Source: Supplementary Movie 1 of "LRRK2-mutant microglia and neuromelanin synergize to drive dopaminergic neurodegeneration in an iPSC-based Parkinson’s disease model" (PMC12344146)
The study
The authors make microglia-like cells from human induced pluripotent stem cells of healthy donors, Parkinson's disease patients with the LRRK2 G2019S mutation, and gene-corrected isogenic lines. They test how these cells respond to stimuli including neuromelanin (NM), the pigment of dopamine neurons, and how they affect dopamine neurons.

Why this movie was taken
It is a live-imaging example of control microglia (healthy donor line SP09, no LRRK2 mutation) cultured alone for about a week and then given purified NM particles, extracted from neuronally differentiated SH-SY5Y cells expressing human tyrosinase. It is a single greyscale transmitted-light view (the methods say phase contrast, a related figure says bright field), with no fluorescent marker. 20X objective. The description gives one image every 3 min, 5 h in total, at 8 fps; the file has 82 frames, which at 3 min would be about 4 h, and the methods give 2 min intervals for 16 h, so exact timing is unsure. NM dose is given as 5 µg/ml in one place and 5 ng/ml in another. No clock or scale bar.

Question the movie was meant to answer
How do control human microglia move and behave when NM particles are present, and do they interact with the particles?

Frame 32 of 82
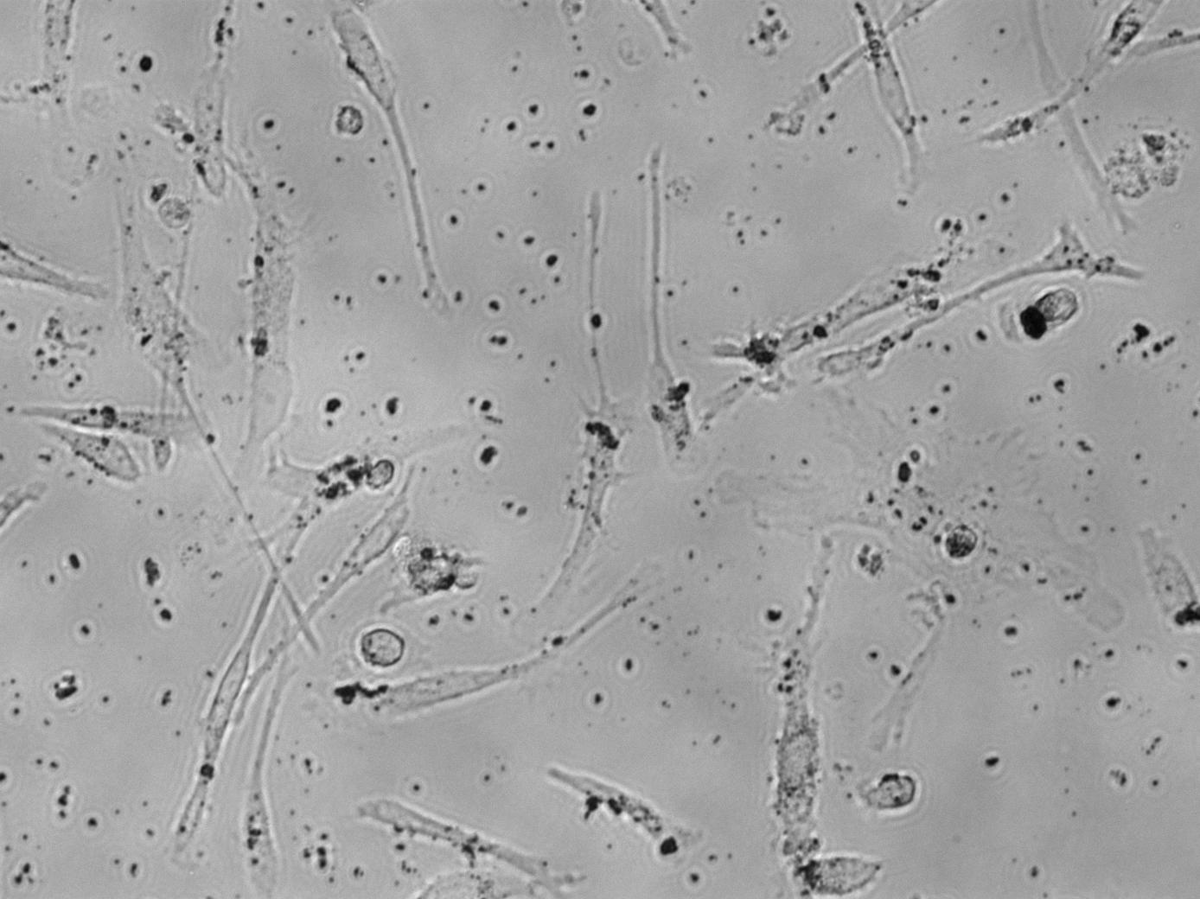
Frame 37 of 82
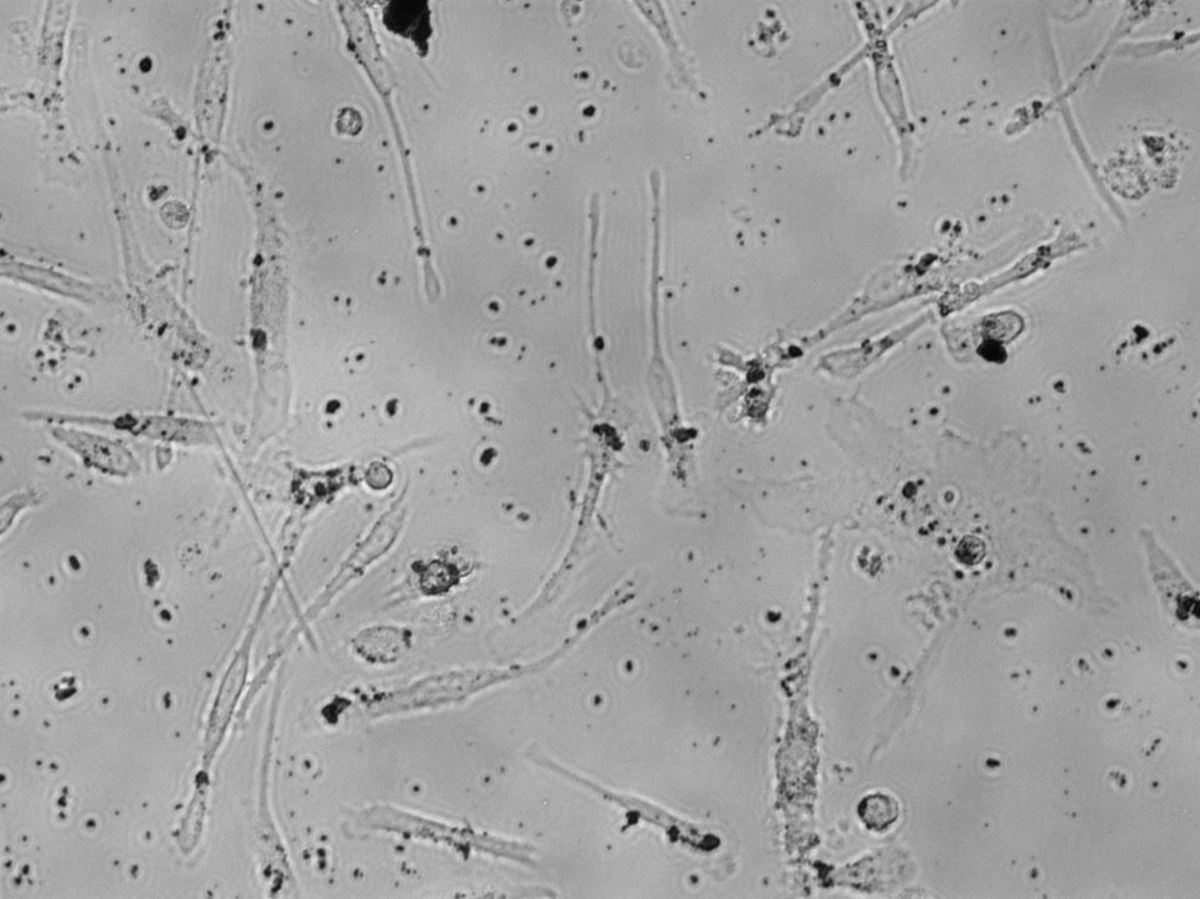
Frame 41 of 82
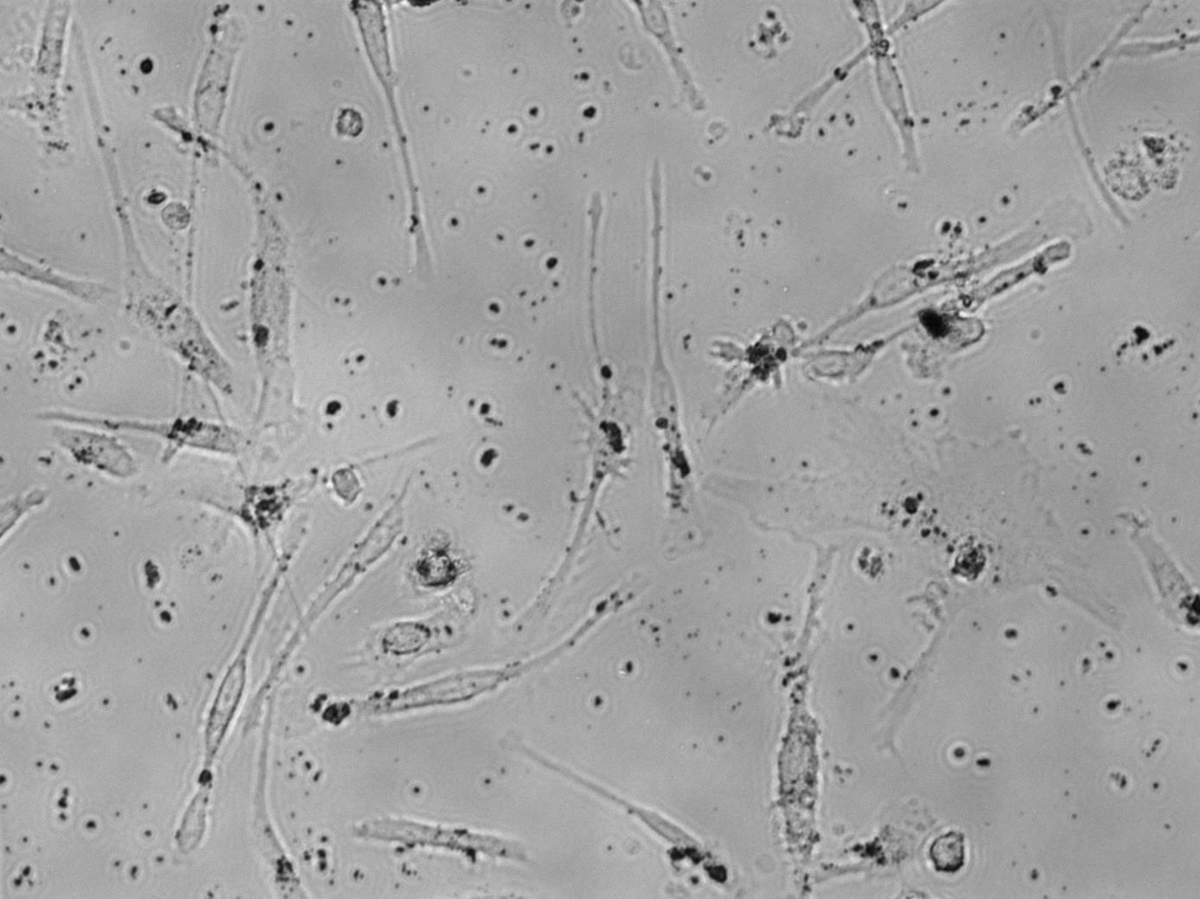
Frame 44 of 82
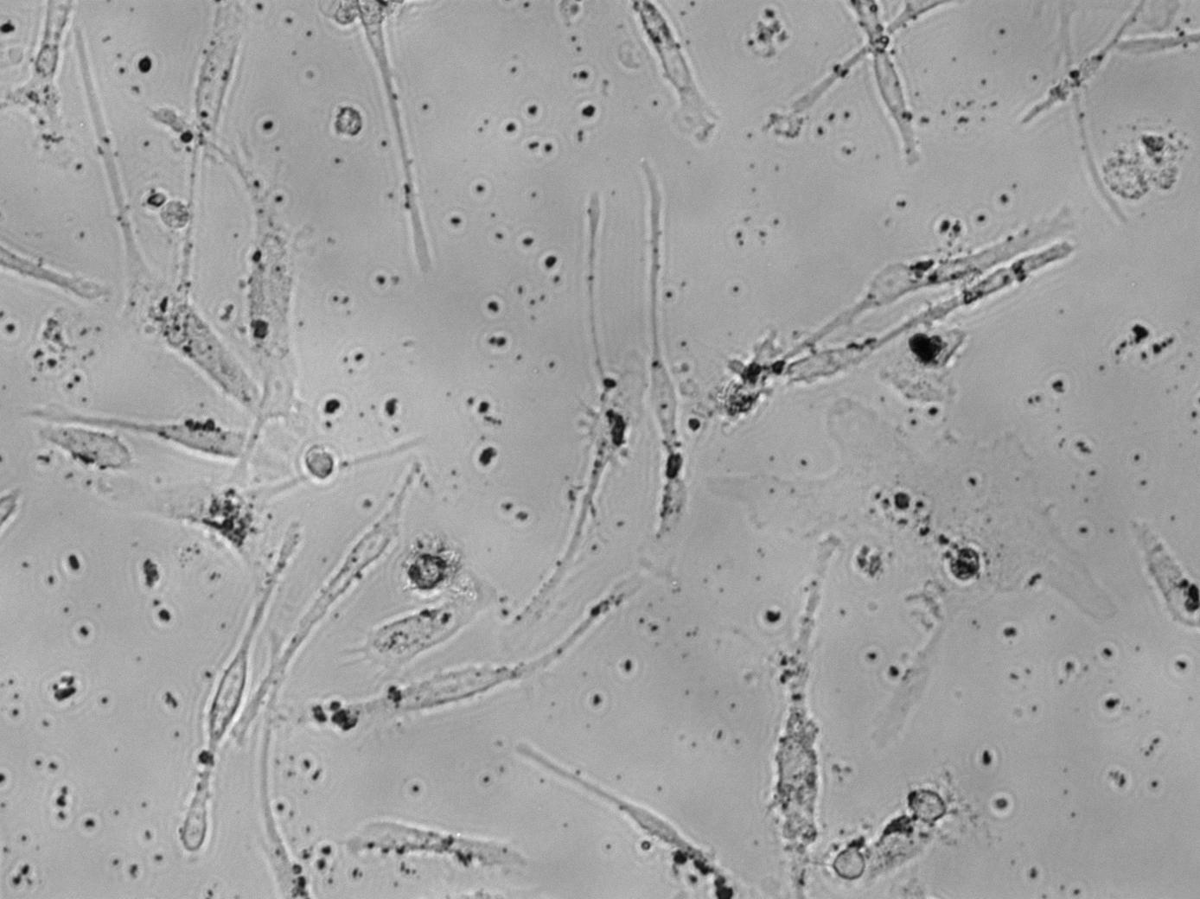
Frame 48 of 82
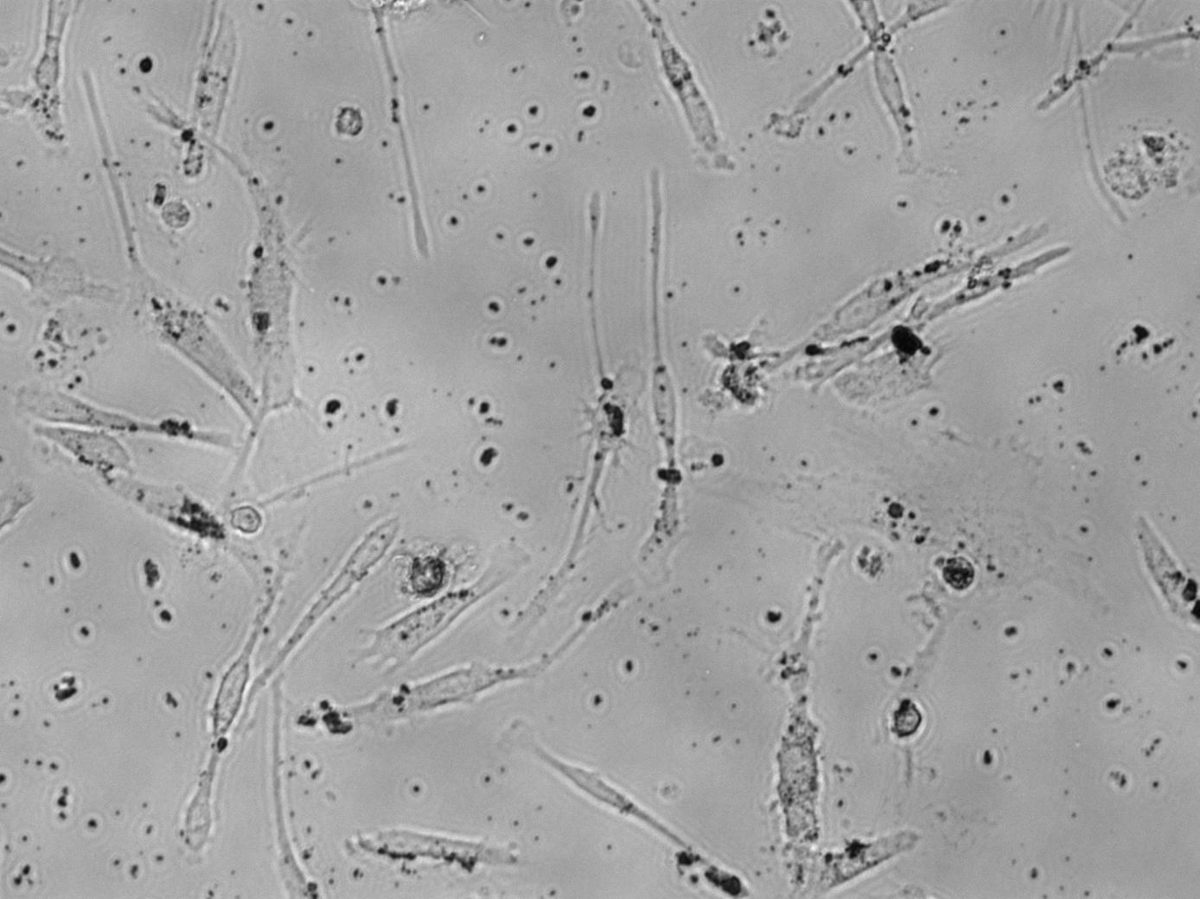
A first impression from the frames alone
The cell that picked up the large particle may leave it on a neighbour and crawl away. Seen: the large particle sits still until about frame 28, then moves with the motile round cell and is brought to the lower spindle. That cell flattens into a thin sheet below the particle (frames 41-58). A flat cell in the same place then moves across the upper spindle (frames 62-70), while the particle stays with the lower spindle and moves along it. Inference: carrier and later flat cell may be the same cell, making this a delivery or abandonment of a load too large to swallow. The notes treat them as separate actors. Sharing of cargo between phagocytes would matter for a poorly degradable pigment.

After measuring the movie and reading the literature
A microglial cell leaves its pigment on another
In one filmed event, a human microglial cell dragged a pigment clump nearly as big as its own rounded body to a neighbouring cell, flattened beside it and apparently crawled away, leaving the clump with the neighbour.

This is one event in one unlabelled movie, and the strictest test of it did not pass. An automatic optical-flow trace follows the flattened cell to frame 57 (65% of points still inside it, against 7% of points started on the neighbour) but loses it by frame 62 and has none at 68. The identity of the cell that finally crawls off rests on tracing by eye, with partial support from a granule clump moving with it.

What is seen: a pigment clump about 27 px across, close to the size of a rounded cell body, lies still for 28 frames with movement no larger than frame jitter. A round cell's lamella touches it and from frame 29 the clump moves with that cell. The pair meets a long spindle-shaped cell at frames 39-42, and the carrier flattens into a thin sheet at 42-46. Sheet and clump are in contact in all 15 frames from 43 to 57, then separate: gaps of 9, 12, 22, 20 and 41 px in frames 58-62. The clump stays with the spindle for the remaining 25 frames and its area does not change measurably. The spindle keeps its own separate foot, so the sheet is not part of it. The sheet crosses that spindle's neck, and a flat cell in the same place then crosses the upper spindle and leaves.

So the observation is confirmed, separation of carrier and clump is strong (0.9), and identity through the last crossing is likely but not proven (0.8).

What is untested: the cause. Passive stripping of a sticky clump, capture by the neighbour, or delivery would look alike. Nothing shows that either cell enclosed the clump or that it was too large to swallow. Counts argue for caution: of three large objects followed through all 82 frames, one changed holder and two did not. A comparable clump met two other cells and stayed with its holder, so contact alone does not always cause transfer.

The paper's text and its figures of this experiment (Fig. 2, Supplementary Fig. 3) report motility and hourly uptake counts, with no mention found of particles changing holder. Microglia are known to pass alpha-synuclein through thin connections (PMC8527836), and retinal glia to pass and wrestle for dying cells (PMC10820749). What is left as new is a single example with a near cell-sized neuromelanin clump.

A decisive test: mixed two-colour microglia with a membrane dye and large clumps, scoring enclosure and holder before and after contact, with fixed neighbours as the sticking control.

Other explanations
Mechanism, given a change of holder:
1) Passive sticking and stripping, about 0.5. For: sharp outline, constant area, carried at the cell's edge. Against: a comparable clump met two neighbours and was not stripped (1 clump, 2 contacts), so contact alone is not enough; too few cases to exclude it.
2) Capture or tug-of-war by the receiver, about 0.35. For: particle on the spindle f39-42, over the sheet f43-46, on the spindle again from f48. Against: no force or membrane is visible.
3) Regulated delivery by the donor, about 0.15. No specific evidence.

Identity:
4) Sheet is a lamella of the lower spindle, about 0.05. Against: separate foot; foot seed points entered the sheet outline at only 0% (f50) and 7% (f57), against 66% and 65% for sheet points.
5) The flat cell of f66-70 is a different cell, or the far lobe belongs to the neighbouring dark cell or upper spindle, about 0.15-0.2. For: flow failure and low outline overlap at 62-68. Against: continuous edges by eye and a granule clump moving with the body.

Artefact:
6) Drift or splice, below 0.02: jitter 1-3 px against steps of 10-14 px.

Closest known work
Nearest opened: PMC8527836 (passages), alpha-synuclein fibrils passed between microglia through thin connections, 37 transfer events, compromised by LRRK2 G2019S. Same: microglia sharing a Parkinson-related cargo. Differs: small internal fibrils through tubes; here a clump near the size of the cell body, whole-cell contact, donor leaves.
PMC10820749 (passages), Mueller glia pass dying cells to microglia, and wrestle for and laterally pass targets among themselves in zebrafish retina. Same: visible contact-based hand-over of a large target. Differs: cell type, apoptotic cargo, in vivo.
PMC6549298 (keyword query, no match): live imaging of frustrated phagocytosis of asbestos.
Abstract only: PMC6746390 and PMC9302974 (fungal transfer between phagocytes); PMC6571464 (accumulation through cannibalistic efferocytosis, needs cell death); PMC12997214 (microglial digestive exophagy of aggregates too large to engulf, no transfer).
Left as new: one example with a neuromelanin clump between human iPSC microglia. No such case was found in 10 searches of open papers.

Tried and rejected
First tracker started at a wrong position and found nothing, corrected in a check. Automatic flow trace across f43-70 failed after f57. Granule-clump tracking worked at threshold 95 and failed at 105. Drift rejected. Sheet as a lamella of the lower spindle rejected. My first draft presented the sheet trace as unbroken and gave identity 0.88; lowered to 0.8. It also supposed uptake might be counted only at an end point; Methods say hourly, so that remark is withdrawn. Possible exchange of small granules (f63-66) and of a pale body (f53-58, f82) not measured, not claimed. No minutes or micrometres given, since interval and scale are uncertain.

